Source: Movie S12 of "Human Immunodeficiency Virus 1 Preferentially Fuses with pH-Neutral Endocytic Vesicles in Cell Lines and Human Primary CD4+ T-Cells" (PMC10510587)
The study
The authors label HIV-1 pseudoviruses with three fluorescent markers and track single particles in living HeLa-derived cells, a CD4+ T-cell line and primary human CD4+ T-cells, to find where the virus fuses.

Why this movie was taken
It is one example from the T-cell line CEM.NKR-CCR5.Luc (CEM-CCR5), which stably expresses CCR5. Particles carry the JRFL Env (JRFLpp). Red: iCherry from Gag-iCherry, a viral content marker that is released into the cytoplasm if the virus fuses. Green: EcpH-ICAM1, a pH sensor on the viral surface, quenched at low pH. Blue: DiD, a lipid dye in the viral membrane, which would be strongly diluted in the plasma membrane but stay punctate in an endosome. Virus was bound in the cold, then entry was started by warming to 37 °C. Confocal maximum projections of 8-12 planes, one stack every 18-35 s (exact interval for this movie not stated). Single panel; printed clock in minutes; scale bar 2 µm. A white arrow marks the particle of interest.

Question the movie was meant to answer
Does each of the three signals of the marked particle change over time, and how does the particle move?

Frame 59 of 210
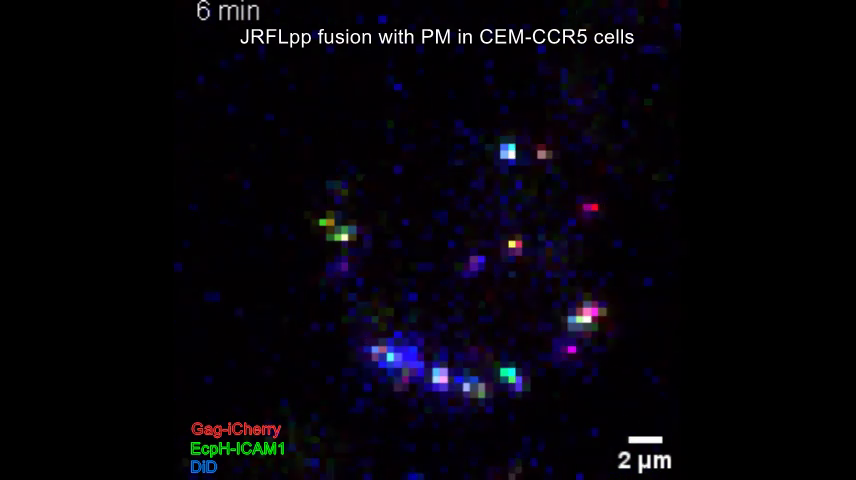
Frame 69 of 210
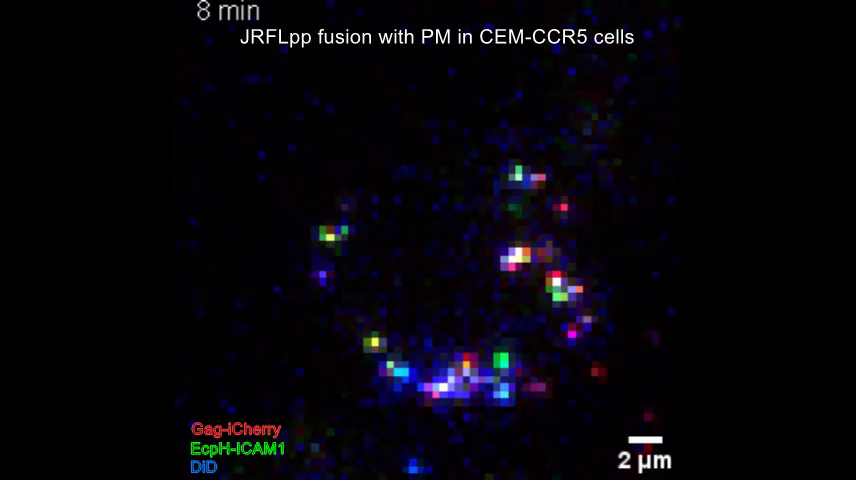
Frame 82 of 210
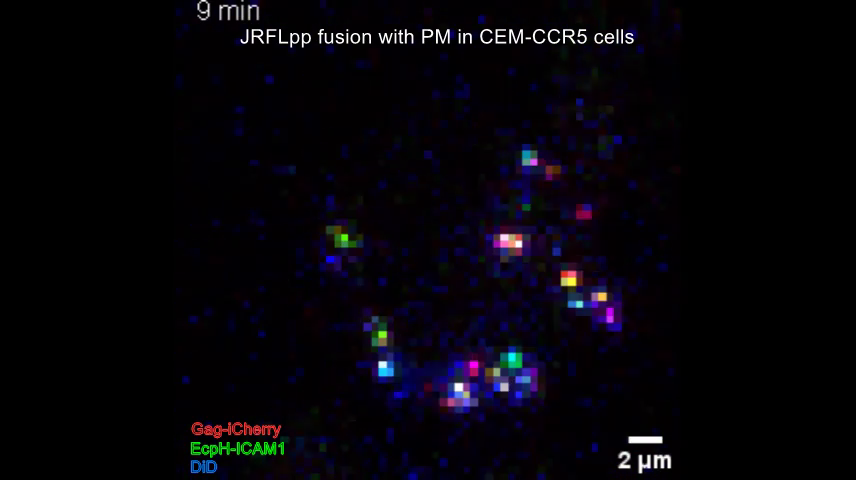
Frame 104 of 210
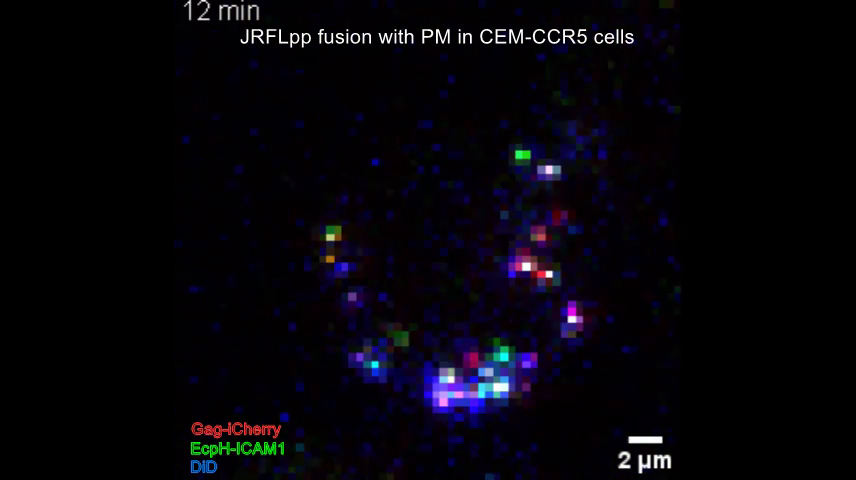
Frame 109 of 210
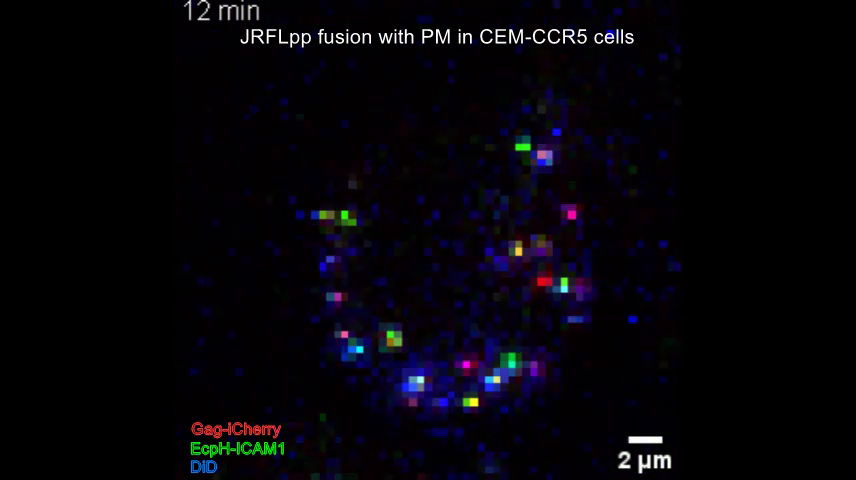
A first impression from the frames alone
The fusion-like loss of iCherry and DiD coincides with marker gain in a touching neighbour. Seen: at frame 85 two spots touch, one EcpH/DiD and one bright in DiD/iCherry; by 90 the first is EcpH-dominated and the second retains DiD. The notes measured nearly constant summed DiD and only about a fifth loss of summed iCherry across the pair. The arrow is present at frame 51 and gone by 57, so it does not identify the particle during the event. Established: content release and lipid dilution at neutral pH would also leave an EcpH punctum. Inference: separation of an EcpH-rich virion from the three-marker virion it had overlapped since about 2 min explains the signal conservation more directly. If so, this example may be a swap of identities; if it is fusion, another labelled virion must have arrived at the same step. The two-step order, iCherry before DiD, is also worth testing as possible slow lipid dilution.

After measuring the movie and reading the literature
A virus "fusion" that looks like swapped identities
In this one movie, the HIV particle said to fuse with the T-cell surface probably did not: its membrane dye and part of its content signal turn up in a touching neighbour, along with surface marker that fusion should not move, as if a three-colour particle slid off a green one.

The decisive test, fitting several emitters in the unprojected stacks, could not be run, and one measurement, the iCherry balance, goes against a pure swap. What follows concerns one event.

When a labelled HIV particle fuses with the plasma membrane it should lose its content marker (iCherry) and lipid dye (DiD) and keep the surface sensor EcpH, since the pH stays neutral. The marked particle seems to do this at about 10 min. The question is whether the lost markers are diluted into the cell or simply go next door.

They go largely next door. The marked spot loses about three quarters of its iCherry and DiD while the touching neighbour's DiD rises almost fourfold. The neighbour gains the equivalent of 86% of the lost DiD and 87% of the lost EcpH, a marker that should not leave a fusing particle in this way. Only 42% of the lost iCherry reappears; the pair falls to 0.75 while a control spot stays at 0.98. Saturation makes that balance unsafe, so partial content release is not excluded.

The history fits a swap without proving it. In the first minute an EcpH-rich, iCherry-poor spot lies beside the three-colour one, and such a spot is what remains afterwards. A yellow-green spot is there too, so which one merged is ambiguous. The neighbour resolves into a three-colour and an iCherry-rich spot in 4 of 25 later stacks and in none of the first 11. The marker offset expected of two superposed particles was not found in the marked spot before the event. In the one other event measured, the isolated particle of Movie S2, iCherry and half the DiD are lost with no gain nearby, so the method can see a true loss.

The authors' first Fig. S5B snapshot matches the particle at frame 59; the other two gave no secure match. Their legends disagree, one giving simultaneous loss at 12.76 min, the other DiD at 10:15 and iCherry at 13:39. In the movie both have largely left the marked spot by about 10:10. Fig. 7C plots one plasma-membrane event in CEM-CCR5 cells, at about 14 min, apparently this one.

I put the swap at about 80%, and genuine fusion with a simultaneous arrival at about 12%. The paper's main claim, fusion in endosomes, is untouched. What weakens is one example of full surface fusion in one T-cell line. The nearest earlier work opened, PMC3297528, saw hemifusion but no full fusion at the surface of these cells. No new virus biology is shown; I class the apparent event as a probable tracking artefact.

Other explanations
1. True plasma-membrane fusion plus a three-marker virion arriving on the neighbour in the same 1-2 stacks (about 12%). For: EcpH-rich remnant, net iCherry loss. Against: no third particle seen approaching; the newcomer's DiD and EcpH would have to match the losses; the EcpH fall of the marked spot is unexplained.
2. Partial content release superposed on the swap (an addition, perhaps 25%). For: net iCherry -25%. Against: display saturation makes the balance unsafe. Bleaching is unlikely, the control spot being 0.98.
3. Hemifusion then fusion, as the movie legend says (about 3%): DiD 10:15, iCherry 13:39. In the movie both leave the marked spot by about 10:10, with only a small further iCherry fall (about 170 to 105) after u41.
4. Lipid transfer to a touching virion (about 3%). DiD rises, but so do EcpH and iCherry.
5. Display, duplicate-frame or drift artefact (<2%): repeats removed, control flat.

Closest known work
Nearest, opened: PMC10510587 (source): same event, read as plasma-membrane fusion. What is left as new is only the reading of this event as a probable swap.
PMC3297528 (opened by keyword): two-colour particles on CEM.NKR-CCR5.Luc; hemifusion but no full fusion at the surface, compatible with this event not being fusion. No passage on overlap returned.
PMC4749635 (opened by keyword): content release with an extraviral pH sensor; no passage on overlap or swaps returned.
PMC3739801 (abstract only): content-marker validation.
Searches for overlap, aggregates, identity swaps or a reanalysis found no report. Swaps at high spot density are a standard tracking hazard (established knowledge).

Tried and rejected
Bleaching or focus: nearby spot flat. Duplicate frames: removed. Wrong particle: snapshot 1 matches. iCherry-before-DiD as slow lipid dilution: one stack, and the figure plots the opposite order. Marker offset inside the marked spot before the event as proof of two emitters: came out negative. Same test in the neighbour at u35-u45: negative. Snapshots 2 and 3: no secure match. First tracker on Movie S2 wandered before frame 45; replaced by a fixed window. Figure traces could not be digitised.

